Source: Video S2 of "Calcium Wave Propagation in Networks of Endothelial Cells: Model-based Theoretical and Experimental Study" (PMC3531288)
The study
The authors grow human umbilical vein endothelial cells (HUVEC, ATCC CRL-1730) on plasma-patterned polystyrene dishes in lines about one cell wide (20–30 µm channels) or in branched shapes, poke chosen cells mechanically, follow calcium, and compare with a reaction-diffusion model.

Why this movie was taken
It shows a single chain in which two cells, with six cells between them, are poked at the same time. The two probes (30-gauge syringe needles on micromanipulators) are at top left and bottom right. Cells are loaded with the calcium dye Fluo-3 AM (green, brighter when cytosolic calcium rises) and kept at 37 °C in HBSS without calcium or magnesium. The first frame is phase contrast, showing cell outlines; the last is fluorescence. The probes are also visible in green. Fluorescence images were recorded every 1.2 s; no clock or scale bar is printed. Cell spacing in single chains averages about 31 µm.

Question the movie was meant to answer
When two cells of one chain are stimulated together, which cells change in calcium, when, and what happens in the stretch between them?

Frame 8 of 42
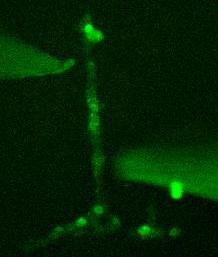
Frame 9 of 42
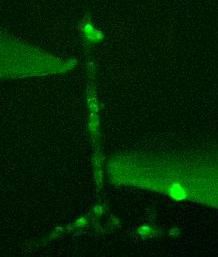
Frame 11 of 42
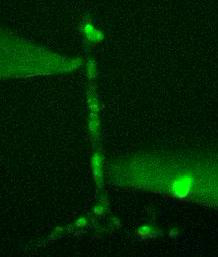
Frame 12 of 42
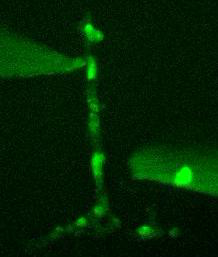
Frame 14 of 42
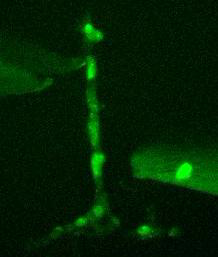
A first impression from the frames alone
A dye-loaded body is shoved by the lower needle during the poke: a possible third stimulus site. Seen: in phase contrast the body has a cell-like round, refractile profile. It lengthens as the needle advances (frame 8), looks larger and brighter in frames 9 to 11, and then lies inside the needle outline. The needle has returned close to its starting place but the body has not, so the two did not move rigidly together. The body then slowly becomes smaller and dimmer. Inference: a loaded cell was squeezed or rolled as the target was touched, and could have released ATP. This source lies closer to the rounded row cell that fires at frame 16 than to the junction round cell that fires at frame 17. Distance from the lower target predicts the opposite order. If this is right, the experiment was not a clean two-point stimulus. Against it: the row's end cell is about as close to the body, or closer, yet also rises at frame 17. Reflection or a focus change could explain part of the brightening.

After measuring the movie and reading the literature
Needle shoves a glowing body; third trigger unproven
In one movie a dye-filled blob beside a poking needle is pushed along and looks brighter, probably in part because of how it sits against the metal, and the timing of three nearby cells does not show that it acted as a third trigger.

What cannot be tested comes first. The movie has no ATP removal, no gap-junction block, no clean-needle repeat and no unclipped data, and none of the 3 other movies has a loaded body pushed by a needle. The third-stimulus idea is therefore untested, and the row timing does not favour it.

The event itself is real: one body in one movie. A round, refractile, dye-bright body sits at the lower needle's edge before the poke. As the needle advances, the body lengthens, enlarges and ends inside the needle's outline. The needle returns to within about 5 pixels of its start; the body stays 14-17 pixels from its own. It was pushed or rolled, not carried rigidly.

Above local needle background its signal reaches 2.3 times baseline at frame 11 and falls to about 1.5 by frame 13; a fit allowing for the clipped core agrees. It starts with needle motion at frames 7-8, before the target cell rises at frame 11. At the peak the needle is smeared between two positions. This sudden rise and fall suggests optics (reflection, focus, movement) more than calcium. The later fading is less clear than I first thought. Against one non-firing cell the body holds near 1.5; against the other it slides from 1.65 to 1.25. It fades slightly faster than both non-firing cells and slower than four of four firing cells. A modest calcium rise or dye loss remains possible. I put the mainly optical reading at about 55%.

Did it trigger the row? Three cells were timed. The bright rounded cell half-rises at frame 15.7, the junction-side cell at 16.6, the end cell at 16.8. Distance from the poked target predicts the junction-side cell first; distance from the body predicts the end cell first. Neither happened. The order fits spread from the middle cell to both neighbours about one frame later, but what started it is unseen. One cell beyond the upper poke, with no such body nearby, fires eight frames after its target, so late firing needs no stray source. The authors mention individual firing events elsewhere.

Figure 6 crops out both body and row, and the text I read discusses neither. Injured cells releasing ATP and starting calcium waves is established, including in endothelium. Even the strong reading (about 10%) would be a handling caveat, not new biology.

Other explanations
Body: (i) its own calcium rise on being pushed, alone or added to the optical effect, about 35%. For: detached loaded cell-like profile, slightly faster fading than bleaching. Against: the fast fall after frame 11, and fading slower than in 4 of 4 firing cells. (ii) Dye loss from a damaged cell, about 10%: the same small residue is all there is for it.
Row trigger (separate question): (a) body released ATP, about 10%. For: it is pushed 3-4 frames before the target fires and is nearer row145 than the target is (about 52 against about 82 px). Against: distance from the body predicts end172 (about 42 px), row145 (about 52), round113 (about 73); end172, the nearest, fired last, about 1.1 frames after row145. Different cell sensitivities could rescue it. In S4 the one off-chain loaded body beside the poking needle did not rise, viability unknown. (b) Chain wave through the junction by gap junctions, about 35%. For: lower chain and junction rise at frames 11-14; 1 attached rounded cell beyond the upper poke fires at frames 19-20 with no stray body there, so late firing needs no third source. Against: round113, beside the junction, fires after row145. (c) row145 fired on its own and passed it both ways, about 30%. For: order; the paper mentions individual firing events. Against: timing soon after the pokes. (d) ATP from the poked chain, about 20%. Against: round113 should precede row145. (e) other, about 5%.

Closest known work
PMC13738708 (opened, abstract-length text only): nearest. Single-cell laser injury in endothelial monolayers; first-ring response blocked by carbenoxolone, farther spread needs extracellular ATP, stopping near 197 um. Same: injured endothelial cell as a possible ATP source. Differs: intended source, drug tests, monolayer.
PMC2857883 (opened, passages): scraped epithelial cells release ATP that drives calcium responses; apyrase abolishes the response to injury medium. Differs: deliberate scratch, epithelium.
PMC5640625 (opened, passages): poked astrocytes signal nearby by gap junctions and farther off by ATP. Differs: astrocytes, sniffer cells and drugs.
PMC4873241 (opened, passages): plasma-lithography endothelial networks under histamine; the passages returned do not treat stray bodies.
PMC3542404 (not in the open collection): same group, mechanically induced calcium in confined endothelial structures; unchecked.
Left as new: only a handling caveat for this one movie.

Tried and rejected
Rigid transport with the needle: rejected. Brightening from local needle glow alone: rejected, it survives background subtraction and a clipped-model fit. My first statement that fading was simply bleaching: narrowed, it holds closely for 1 of 2 non-firing cells. Mirror-image test on the shoulder: compatible, not decisive. Row order by distance from the body or from the target: neither fits all 3 cells. Signal in the links between row cells: too dim to time, 2-4 grey levels at most. Direction of the rise inside row145: not resolved; left and top sides are slightly ahead at frame 15. chain_low1 seems to rise at frame 9 but is at the needle's edge then, so it was not used.

